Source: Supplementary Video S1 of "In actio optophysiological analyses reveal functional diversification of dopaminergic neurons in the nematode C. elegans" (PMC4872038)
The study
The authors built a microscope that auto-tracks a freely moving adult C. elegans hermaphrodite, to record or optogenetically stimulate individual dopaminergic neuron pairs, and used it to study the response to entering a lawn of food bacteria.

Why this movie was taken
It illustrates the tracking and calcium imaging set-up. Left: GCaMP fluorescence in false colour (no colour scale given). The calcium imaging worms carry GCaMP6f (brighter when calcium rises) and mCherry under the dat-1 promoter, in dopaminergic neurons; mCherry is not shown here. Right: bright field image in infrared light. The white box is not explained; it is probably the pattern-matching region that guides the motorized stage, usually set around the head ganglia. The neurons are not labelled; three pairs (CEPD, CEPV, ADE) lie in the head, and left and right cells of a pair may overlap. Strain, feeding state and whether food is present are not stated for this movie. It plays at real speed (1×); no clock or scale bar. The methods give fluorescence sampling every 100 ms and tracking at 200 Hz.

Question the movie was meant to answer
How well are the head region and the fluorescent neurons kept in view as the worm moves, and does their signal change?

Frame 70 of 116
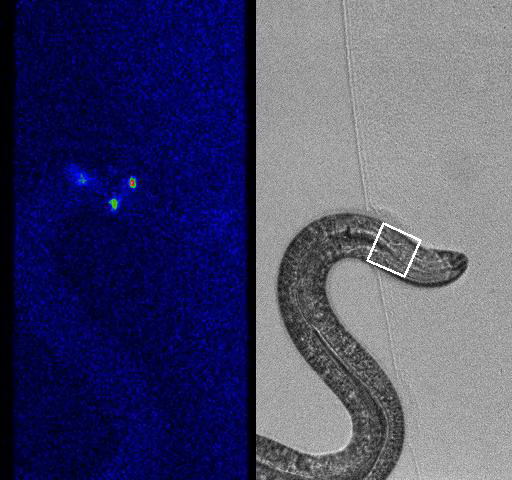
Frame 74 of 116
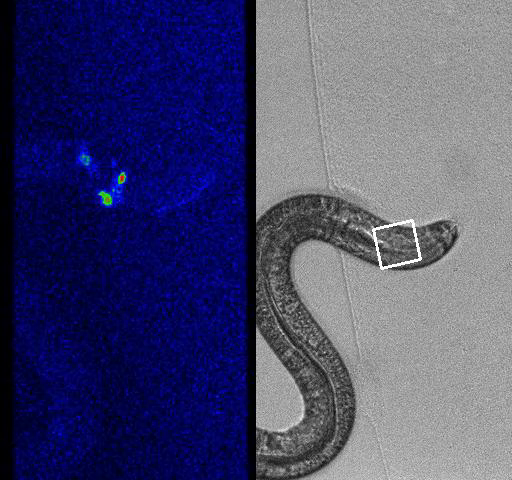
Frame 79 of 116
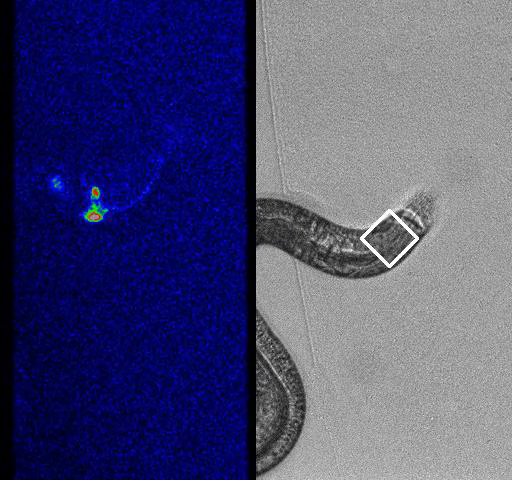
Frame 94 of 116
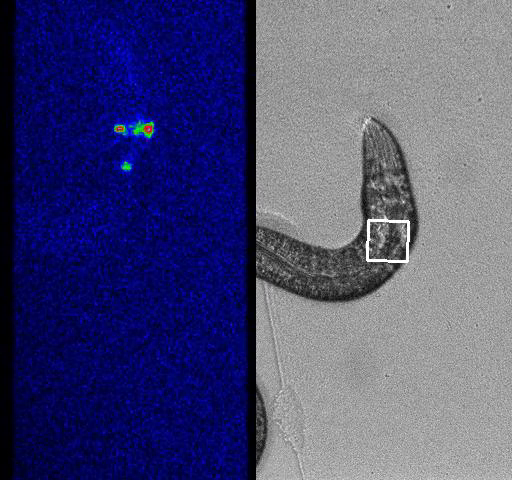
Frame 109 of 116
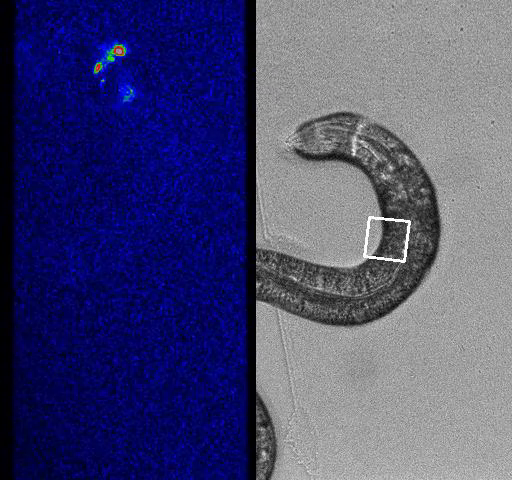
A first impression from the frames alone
The head becomes lastingly shorter as the CEP signal rises. From the contact sheets, the distance from the midpoint of the paired GCaMP sources to the dim source behind them looks fairly constant before entry. It looks about a fifth shorter from roughly frame 74 to the end (rough visual estimate). Over the same frames the head looks darker, broader and blunter in bright field. The notes treat tilt as brief, around frames 76-79, 88 and 113-114, but this change seems to persist. A sustained tilt out of the image plane would be a lasting confound for the apparent CEP plateau. Alternatively, head muscles on both sides may shorten together on food, which would be a postural response in its own right. Left-right order of the sources is preserved, so the worm has not rolled over by 180 degrees.

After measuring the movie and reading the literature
Worm's head looks shorter inside food lawn
In the one worm filmed entering a patch of bacteria, the distance between two sets of head neurons looks about one sixth shorter for the last 29 frames of the movie; the cause is untested, and a head tilted out of the picture plane or a head that is really squeezed shorter both remain possible.

The tests that would settle the cause, a z-stack, mCherry positions and further lawn entries, cannot be run here, and the tests that could be run disagree. What follows is one worm and one entry.

Before entry, the two bright head sources (CEPD and CEPV by the paper's anatomy) and the dim source behind them (presumed ADE) form a triangle that flexes with each head bend. Inside the lawn it is flatter along the body axis. In 28 of 29 frames from 88 to the end, the pair-to-ADE distance is below the lowest value of the 66 pre-entry frames. At matched bend it falls from 46.4±0.9 to 38.6±1.3 px, 17%, with pair separation unchanged at 26.7 px. The change is less abrupt than this sounds: the distance was drifting down before entry (48.1 to 45.9 px), is 6-8% below the bend fit in frames 67-87, and makes its largest step at 86-90, after the calcium rise at 74-78. The matched baseline lacks frames 49-66. Lasting darkening is not confirmed, and widening is partly taper and lawn ripples.

An axial change that leaves the pair separation alone fits a head pitched out of the image plane. The angle, about 34°, would mean a rise of 21-26 µm, possible in a 30-40 µm lawn (inference). The nose does leave focus at 76-81. But it is sharp again around 86-94 when the distance is already short, neither ADE nor the steady CEP source is clearly defocused, and the outline is wider. These favour true compression, while the unchanged pair spacing opposes it. I put tilt at 50% and compression at 35%.

S2 shows a similar axial shortening in 37 of 279 frames, then recovery; S3 shows none sustained. Neither shows a lawn, so food dependence is untested, and 'lasting' means only the final 29 frames of S1.

The calcium plateau is probably not produced by this change: one source doubles before the main step. Its partner and ADE rise only slightly and later, though display background also rises. The paper uses an mCherry ratio against motion.

The source text, Figs 1-3 and the supplement text do not mention head geometry on entry; Fig 4 and the Fig S1 page were not viewed. The nearest paper I opened already reports large 3D head deformation in moving worms. What is left is one measured instance without a known cause.

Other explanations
1. True axial compression, active (dorsal and ventral muscle together) or passive (lawn drag on the head), about 35%. For: wider outline, sources not defocused, crease-like bands. Against: pair separation does not widen; lawn film alters the outline from 96; in S2 the pair does not widen either. A mixture with tilt is possible and inseparable; it is split between the two.

2. Roll about the long axis, about 5% as sole cause: it would narrow the pair, not the axial distance. It may contribute at 74-87, where the pair is narrower (24.4 px), and roll plus widening could cancel in the pair separation.

3. Pre-entry drift or incomplete bend correction, about 5%: the distance was already falling before entry.

4. Measurement artefact (source shape, saturation, display), about 5%: radius and peak variants keep the effect. Display background rises from 78 to 105 after entry, so brightness comparisons are uncertain; distances are less affected.

Calcium confound: one source doubles (47k→97k) at 74-78, before the main step. The partner is 56-61k then, up to 68k at 96-104; ADE is 40-45k up to 101 and 53k at 102-116. The small later rises could be optical. A tilt is unlikely to explain the doubling, but mCherry is not shown.

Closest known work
Nearest opened: PMC5436637 (matching passages): the head of freely moving C. elegans deforms greatly in 3D, which can mask neural signals if uncorrected. Same: inter-neuron geometry changes in a moving worm. Left as new: one measured -17% axial change within a lawn, cause unknown.

PMC6040744 (opened at matching passages): 3D head movement during foraging in agarose, and the statement that even on a flat surface head movement needs 3D imaging. Differs: no lawn entry, no neuron spacing.

PMC4814519 (opened at matching passages): food alters whole-body posture measures. Differs: no head length in the passages read.

Not opened beyond title and opening: PMC4731793 (muscle contraction changes body size under optogenetics) and PMC4424945 (3-D imaging of behaviour).

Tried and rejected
- Full shortening from frame 74: not supported; only about 8-9% then.
- Head bend as sole cause: unlikely after matching, with the baseline limits stated above.
- Outer source shape or saturation: rejected.
- Sustained darkening: not found.
- Panel registration timed out; later fit gave scale 0.85-0.9 and about one frame lag, weaker after entry.
- First outline script failed at the border, redone. Line-profile widths too noisy to rely on (SD up to 15 px).
- First S2 script failed, redone; overlay markers there make S2 brightness unreliable (red-marked source +35-40% while short).
- Searches on head lifting, lawn edge mechanics and contraction on food found no such report.

